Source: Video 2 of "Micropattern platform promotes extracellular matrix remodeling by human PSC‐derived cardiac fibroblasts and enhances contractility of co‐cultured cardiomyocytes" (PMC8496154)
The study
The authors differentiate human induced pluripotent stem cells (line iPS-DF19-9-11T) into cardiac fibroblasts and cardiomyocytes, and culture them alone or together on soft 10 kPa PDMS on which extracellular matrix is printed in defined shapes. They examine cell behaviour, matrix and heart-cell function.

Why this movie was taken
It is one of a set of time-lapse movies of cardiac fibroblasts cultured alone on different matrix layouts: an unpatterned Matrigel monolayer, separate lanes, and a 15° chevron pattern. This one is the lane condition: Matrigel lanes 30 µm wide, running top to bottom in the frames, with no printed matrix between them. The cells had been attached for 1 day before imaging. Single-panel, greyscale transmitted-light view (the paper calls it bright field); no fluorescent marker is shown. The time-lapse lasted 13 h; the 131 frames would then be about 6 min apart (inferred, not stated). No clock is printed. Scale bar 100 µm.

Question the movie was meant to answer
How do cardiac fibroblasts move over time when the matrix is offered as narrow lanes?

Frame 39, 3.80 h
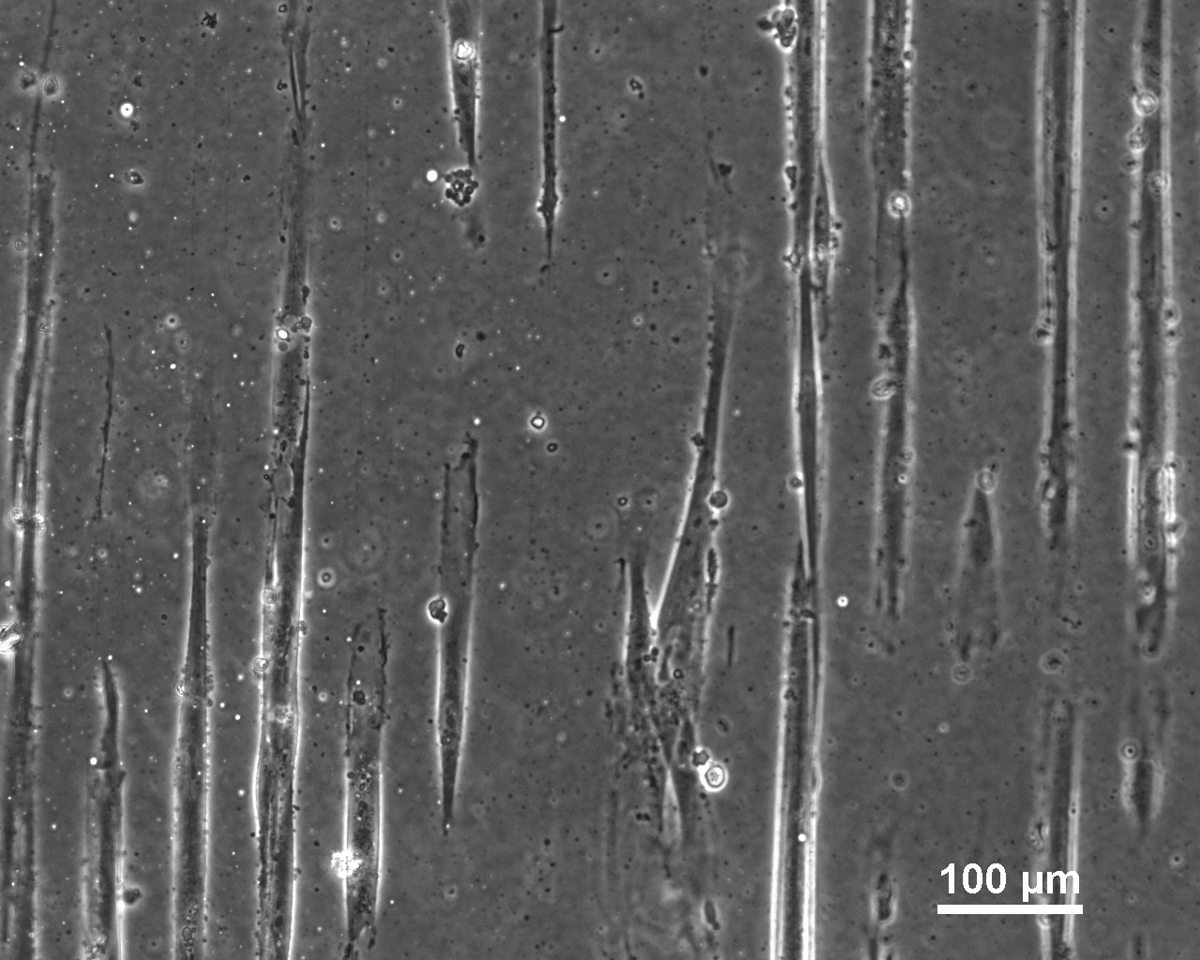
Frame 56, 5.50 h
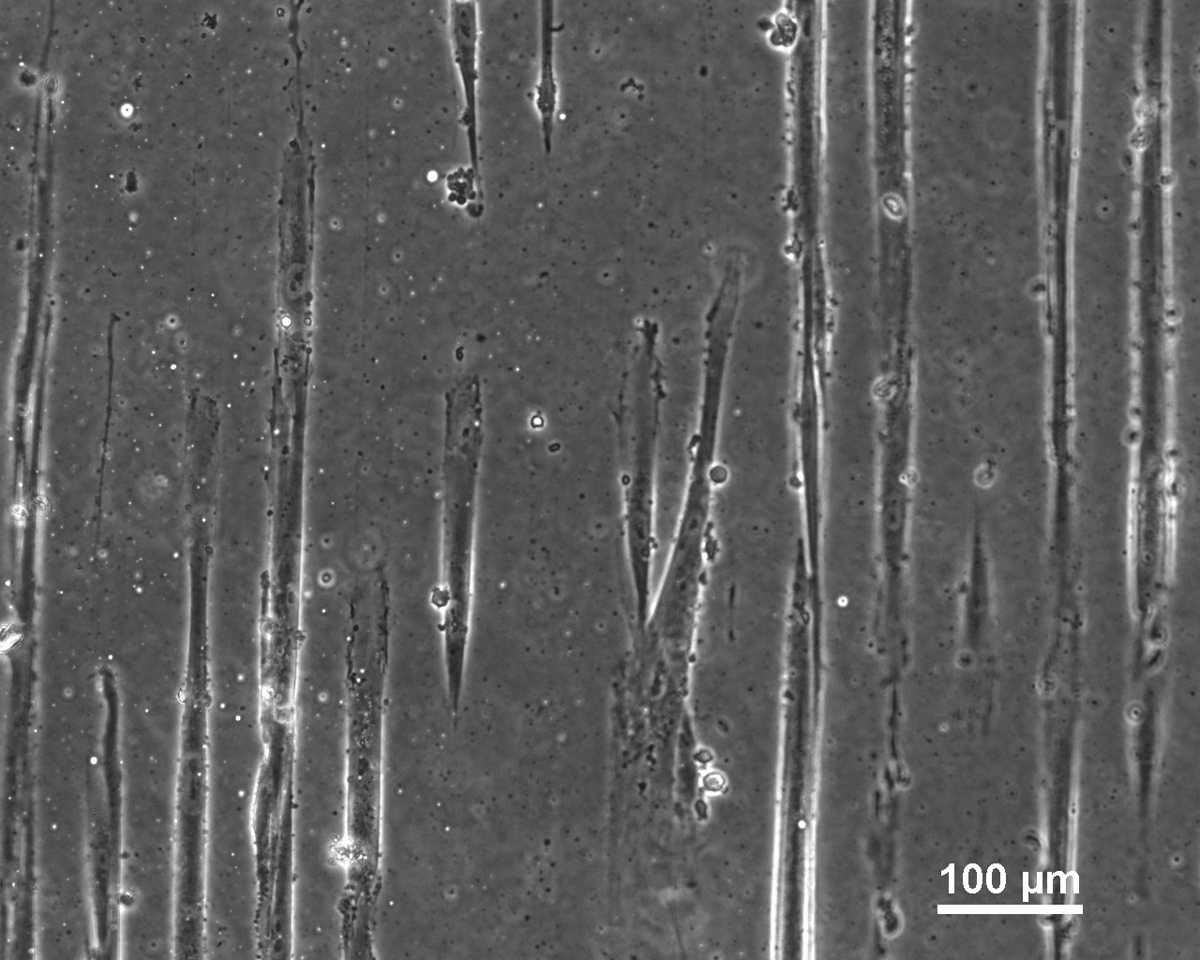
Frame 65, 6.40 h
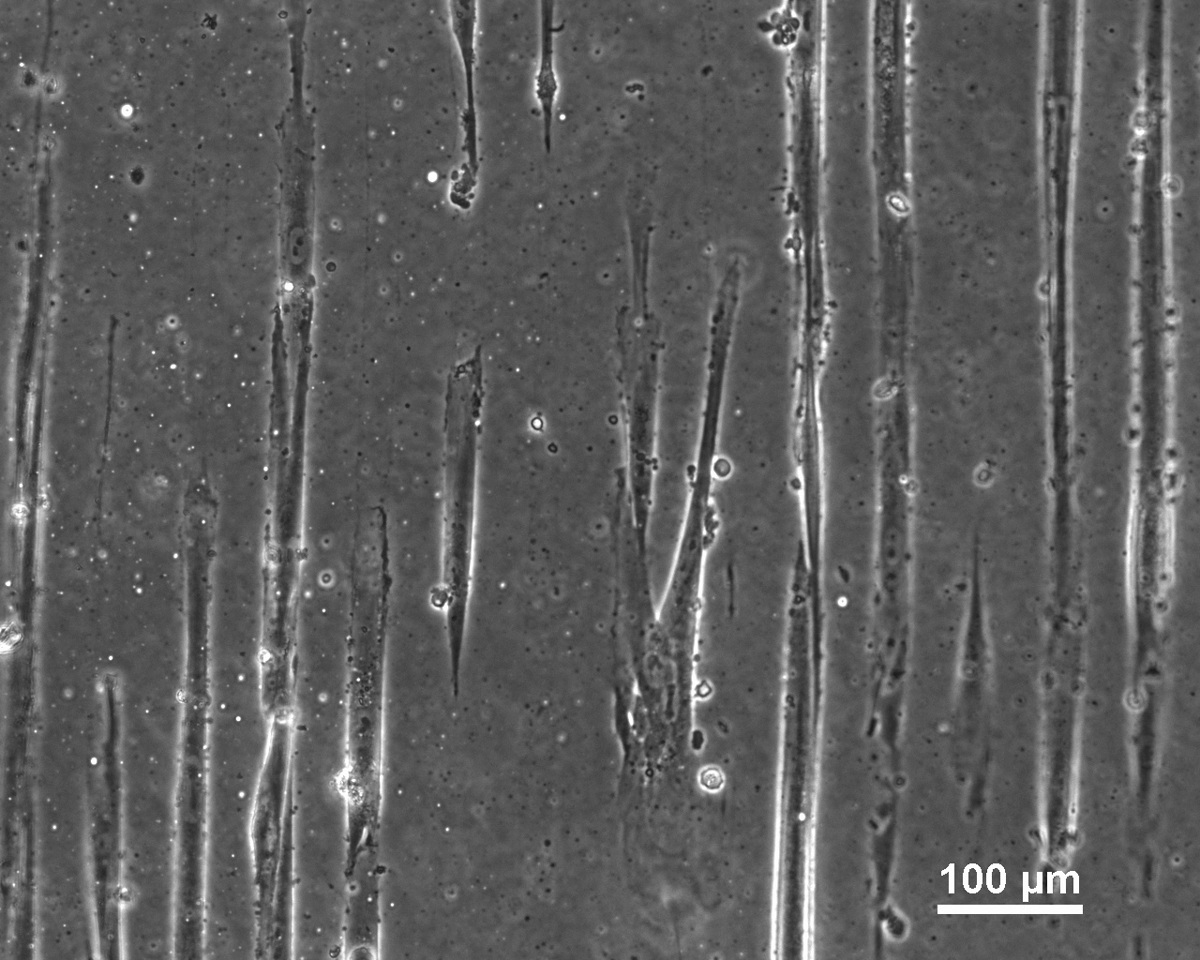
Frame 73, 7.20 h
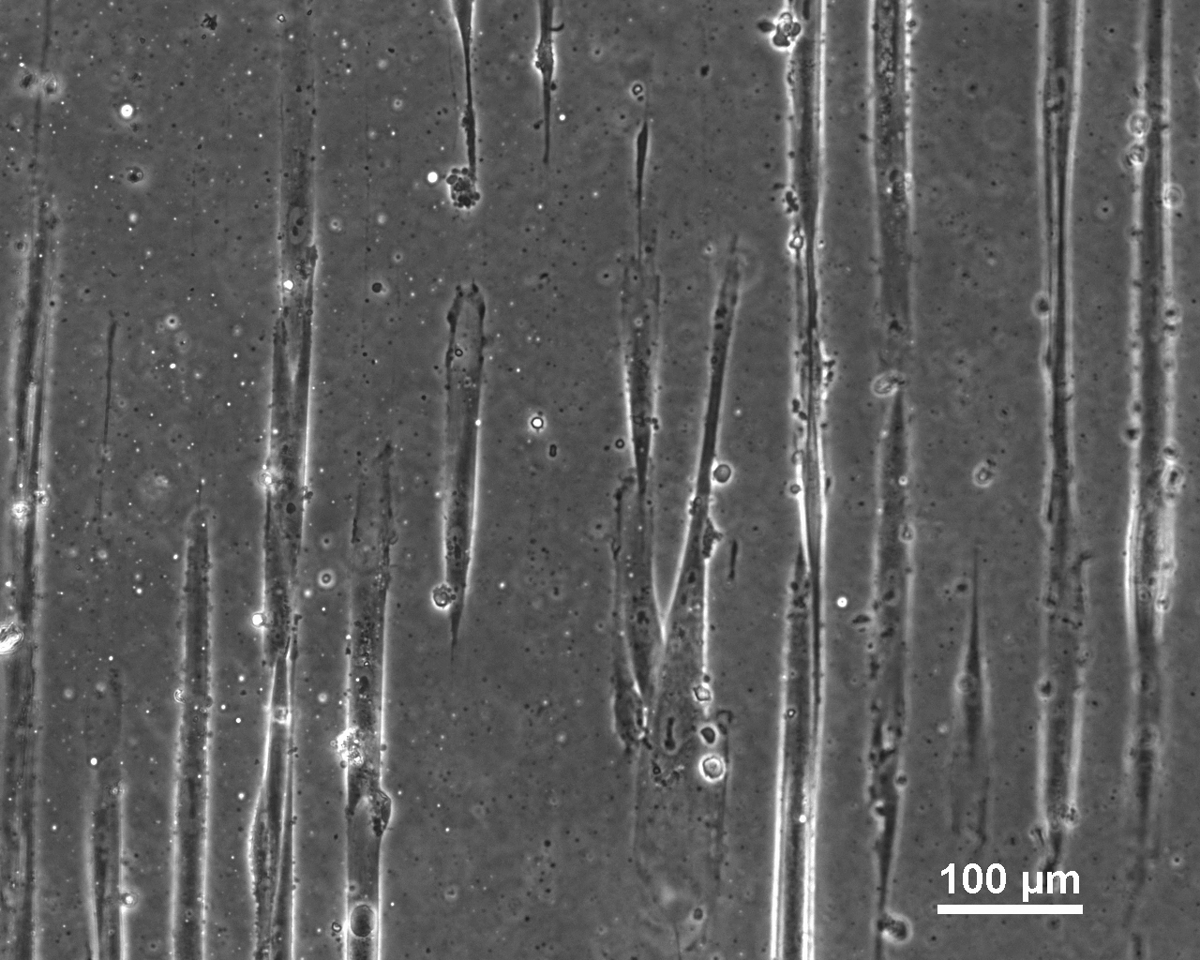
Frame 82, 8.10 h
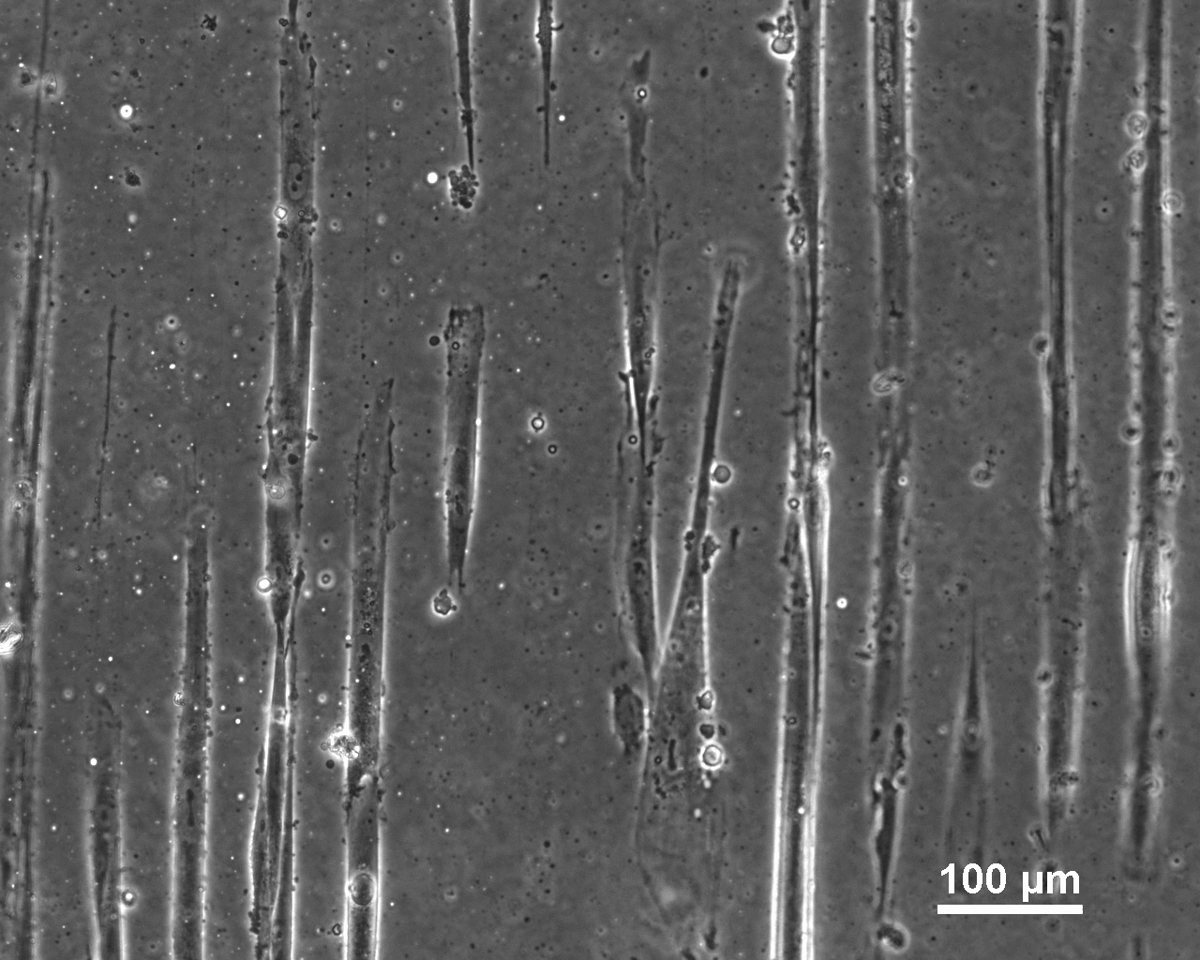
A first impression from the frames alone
Abrupt tail releases occur at nearly the same cell length each time. Seen: rough contact-sheet lengths shortly before the four releases are all about 270–280 µm (3.3, 4.8, 7.8 and 10.7 h), although the waiting times differ (about 1.2, 3.0 and 3.1 h). Lengths after release are mostly about 190–250 µm. Inference: the tail may fail at a critical length or tension rather than after a fixed time, like a stick-slip oscillator with a strain threshold. A caution is that the cell reaches about 290 µm near 9.7 h without snapping and its tail slips more slowly first, so the threshold may depend on the local anchor. The notes describe stretch and release but not a repeated length.

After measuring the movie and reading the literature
Fibroblast tail releases: fixed length not shown
One heart fibroblast crawling along a narrow lane let go of its tail in four sudden jumps, each when it was fairly long, but four jumps in one cell cannot show a set breaking length, and two jumps in a neighbouring lane came at clearly shorter lengths.

A crawling fibroblast must repeatedly free its tail. The first reader proposed that one isolated cell does so at the same length each time, as a stick-slip device with a strain threshold.

The decisive tests fail or cannot be run. Only one cell was clean enough, it jumped four times, and no stiffness or contractility change was filmed. Length at release is not demonstrably tighter than length at other times (chance about 25%), and length cannot be separated from elapsed time.

What is seen: all four jumps are real, each within one frame (37→38, 49→50, 79→80, 110→111), while specks on the substrate stay still. Lengths just before are 297, 276, 271 and 308 µm, so only 2 of 4 lie in the claimed 270–280 µm band. The fourth had been underread because the thin front was hidden by debris.

Some evidence favours a length effect. None of 66 frames below 270 µm was followed by a jump, against 4 of 44 above (post hoc cut, autocorrelated frames); three of four releases were near the top of their own cycle, and cycle peaks have a CV of 4%. But any stretch-and-release cycle gives long lengths at release: drawing from the longest quarter of each cycle matches the observed tightness 71% of the time.

Other evidence speaks against a fixed threshold. Forty of the 44 long frames had no release. The longest state, 307–312 µm, crept rather than snapped. A smaller slip occurred at 236 µm; including it removes both tightness and length bias (P=0.63 and 0.21). In a nearby lane two jumps came near 206 and 212 µm and one at 290 µm or more, though neighbours overlap. Time fits too: no jump came within 9 frames of another, and 2 fell in the 5 frames longest after one. One jump followed front collapse.

The best account is ordinary intermittent rear detachment, shown here for one cell. Clear tail creep preceded 3 of 4 jumps. Tension, adhesion and local anchoring are untested inference. The chevron and monolayer movies offered no usable cell in the stills seen.

The source paper, with Figure 3 as its only figure of this experiment, reports tracks, direction and speed, not cell length or tail release. Steady-front, oscillating-rear stick-slip migration is reviewed in PMC11062138, and release at a critical tail stress is modelled in PMC3523968. Hennig 2020 could not be opened. What is left as new is at most the cell type and the slow intervals.

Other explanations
1) Fixed critical length or strain in this cell (about 10%). For: 4 of 4 releases at ≥271 µm, 0 of 66 frames below 270 µm, tight cycle peaks. Against: 40 of 44 frames at ≥270 µm had no release; tightness within chance (P about 0.25); a slip at 236 µm; 49→50 came 15 µm below its own cycle's peak; two jumps in a nearby lane at about 206 and 212 µm.
2) Elapsed time, either a timer or ageing of the anchor (about 10%). For: 0 releases in the 36 frames within 9 frames of a release, and 2 in the 5 frames at ≥29 frames elapsed; two intervals are nearly equal (3.0, 3.1 h). Against: one interval is 1.2 h. Not separable from length, because length grows with time.
3) Front collapse or cell-wide contraction (about 5%; 1 of 4 jumps). The front fell back from y≈247 to 318 px over frames 78–83, starting before 79→80; near the other three it was steady or advancing.
4) Artefact: not for the jumps. Early drift (up to about 21 px) is confined to the first frames and corrected; no duplicated or spliced frames. The reader's near-identical lengths are partly a reading artefact from debris hiding the front.

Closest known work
Nearest opened: PMC11062138 (by passage), review of mesenchymal migration on 1D lanes: a "moving oscillatory" state with the back edge oscillating while the front moves almost steadily, explained by stick-slip clutch friction. Same: steady front, stick-slip rear on adhesive lanes. Differs: MDA-MB-231 periods 10–60 min against irregular 1.2–3.1 h here.
PMC3523968 (opened by passage), theory: the tail detaches when its stress passes a critical value, repeatedly. Same: the proposed hypothesis, in stress rather than length. Differs: model, no measured release lengths in the passages read.
PMC6941913, Hennig et al. 2020: tried, not in the collection; whether it measures length at release is unknown to me.
PMC6863396, PMC7153896: not opened, search openings only.
Left as new: at most the cell type and the slow intervals, in one cell.

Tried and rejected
Automated edge detection: rejected for frames about 80–111, where stationary debris mimics cell ends; hand readings on background-subtracted strips used instead. They were made once by one reader, not blind. Rear-strand length as the threshold: 87, 90, 90, 104 µm at the jumps and 78 µm at the slip, but 122–124 µm tolerated. Pooling 7 jumps in two lanes (the 290 µm one being a lower bound): CV 15%, 5 of 7 in 271–308 µm, 2 of 7 in 270–280 µm. Anchoring at visible specks: not tested, specks are dense. Lanes x≈300, 550 and 1050: length not measurable because of overlap or a front outside the frame.

